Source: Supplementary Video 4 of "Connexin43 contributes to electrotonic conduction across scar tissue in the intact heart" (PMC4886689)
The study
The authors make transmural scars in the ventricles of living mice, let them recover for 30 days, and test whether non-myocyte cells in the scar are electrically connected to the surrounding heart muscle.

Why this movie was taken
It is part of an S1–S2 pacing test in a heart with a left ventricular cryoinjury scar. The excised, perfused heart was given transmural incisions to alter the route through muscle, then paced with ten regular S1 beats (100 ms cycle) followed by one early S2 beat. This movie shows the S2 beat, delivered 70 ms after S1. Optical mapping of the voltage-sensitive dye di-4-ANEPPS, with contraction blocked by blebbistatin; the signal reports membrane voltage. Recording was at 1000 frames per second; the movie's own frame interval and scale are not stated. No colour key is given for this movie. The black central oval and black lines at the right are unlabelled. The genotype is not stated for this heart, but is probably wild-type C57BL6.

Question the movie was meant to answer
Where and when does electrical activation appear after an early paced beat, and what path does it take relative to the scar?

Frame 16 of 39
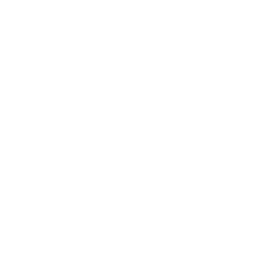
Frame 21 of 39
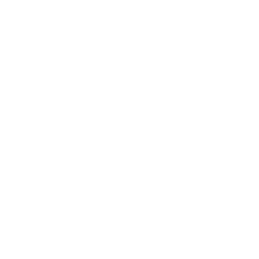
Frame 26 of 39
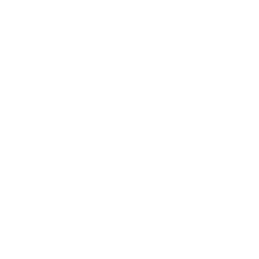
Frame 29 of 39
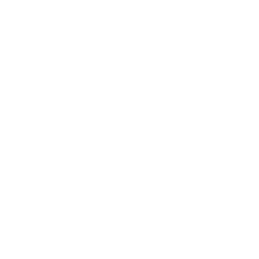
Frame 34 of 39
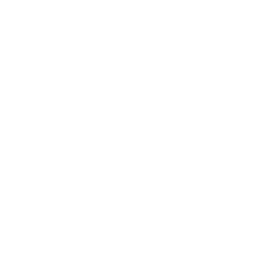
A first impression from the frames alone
A thin graded rim along the upper oval margin may link the cut-side band to the far-edge breakthrough. Seen: once the lower muscle and strip are excited, pixels along the upper near margin of the oval stay raised and brighten gradually, while muscle farther out stays dark. When the far-edge focus appears (frames 26-28), its faint rim also extends around the top of the oval. No broad front passes over the top at this time. Inference: a narrow or buried border-zone strand, rather than current straight across the oval, could carry excitation from the cut-side band to the far edge. This is an alternative the summary largely dismisses because it considered only a broad wave over the top. The upper margin was already bright in frame 1, so part of the signal may be a fixed offset or scatter.

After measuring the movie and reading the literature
Glow along scar's top edge, not a route
In one heart, after one early beat, the upper edge of a scar holds a partial voltage signal for a few milliseconds, but most of that edge lags the far-side breakthrough and a surgical cut crosses it, so it looks like passive spread or optical blending, not a strand of muscle carrying the beat.

A premature beat in this scarred mouse heart spreads below the pacing electrode, blocks above it, and then reappears at the far side of the scar. Could a thin bright rim over the top of the scar be the hidden link? The decisive test, cutting only that rim, was not done, and the scar interior is masked. What follows is one heart and one S2 beat, with its S1 beat as comparison.

The rim is real. The upper near margin rises to partial amplitude from frame 18. The top holds at about 45% in frames 27-29, in 17 of 20 rim pixels against 2 of 26 farther out, before its full upstroke. Part of the near-side brightness is a noisy offset in pixels that appear scaled to their own range.

Timing is against the proposed route. Half-height comes at 18.4 on the upper near margin, 26.3 at the far focus and 29.6 at the top. At a 30% threshold, 17 of 20 top pixels follow the focus; 3 precede it. Against my reading, the faintest onset is synchronous, the rim nearest the cut is slightly brighter at frame 25, and the plateau dips near 102 degrees and rises again toward the cut. Signal may therefore enter from both sides.

Anatomy also weighs against it. Figure 6B shows that the black lines at right are the electrode; the true upper incision crosses the rim at about 80 degrees. In S1, the same measurement sees a normal wave pass along the rim and a jump from 10.6 to 15.1 between adjacent bins at the cut. A deep strand remains possible, and the paper's 50-micrometre histology is mainly about smaller right ventricular scars.

The top trace is roughly half far-focus and half outer-muscle signal, with no weight on the near margin, though the fit is incomplete. That favours passive spread or optical mixing, which I cannot separate: ordinary fronts are also several pixels wide. Scatter is known to stretch optical upstrokes (PMC4400155).

One lead survives weakly. The delay from upper near margin to focus is similar in both beats, 7.9 and 8.5 frames, as a short path round the incision tip would give. But Figure 6C shows the S1 front sweeping in over the top, so S1 is not a clean test.

The paper plots both far-edge sites and the tapering early zone in Figure 6D and credits passive scar current. Only the brief plateau is undescribed. This is a minor detail of a reported result.

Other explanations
1. Surviving border strand over the top drives the focus, ~8%.
   For: upper near margin depolarises first; shortest route (26 px against 41); 80 deg slightly high at frame 25; 3 of 20 top pixels early.
   Against: 17 of 20 late; cut across the route; S1 jump; zero near-margin weight. A deep or masked strand is not excluded. The 'within 50 um' histology comes from the section on RV direct-current scars, and Fig 1 labels an RV scar, so it is weak evidence for this LV cryoscar.
2. Current through the upper scar round the inner tip of the incision feeds the focus, ~15%. May coexist with the best reading.
   For: near-to-focus delay 7.9 frames in S2, 8.5 in S1, whereas lower near-to-focus is 11.7 and 6.7.
   Against: 2 beats, 1 heart; Fig 6C shows the S1 front sweeping to that site from the top, so the S1 delay is not a clean test.
3. Blur, scatter or scaling alone, ~20%. For: mixture fit, raised baseline, broad fronts. It is not separated from passive voltage. It cannot explain why the focus itself fires.
4. Lower wave reaching the upper focus along the far edge, ~5%. Against: rim at 160-190 deg fires after the focus.

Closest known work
Nearest: PMC4886689 (source, opened). Same beat, same far-edge sites, passive-scar explanation, larger scar signals near the edge. Left as new: only the ~45%, three-frame plateau on the top rim and its lag, in one beat.
PMC4400155 (opened, passages): rabbit optical mapping; depth weighting and lateral scatter stretch the optical upstroke. Same: a mixed optical upstroke. Differs: near-infrared dye, no scar or cut.
PMC6199960 (opened, passages): rat infarct border, di-4-ANEPPS, slower rise and connective tissue over myocardium. Differs: no cut or breakthrough.
PMC10538996 (opened, passages): review citing the source paper, attenuated border waves and Quinn 2016, action-potential-like signals in non-myocytes at mouse cryoablation borders. Differs: no timing round an incision.
PMC4164003, PMC6798176, PMC5940892, PMC12062413: not opened, abstracts only.

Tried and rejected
My earlier wording that amplitude falls steadily from focus to top: withdrawn, it dips at 102 deg and rises toward the cut. My earlier use of the 50 um histology as strong evidence: weakened. The S1 delay as support for an upper path: weakened by Fig 6C. Single half-rise times mislead on two-step traces, so 15, 30 and 50% thresholds with bootstrap were used. Last-crossing map used as overview only. The 20% values for 115 and 150 deg in S2 in a check were tripped by residual signal in frame 1 and dropped. First oval segmentation failed, fixed in a check. Searches for rim conduction round a cut scar found nothing closer.

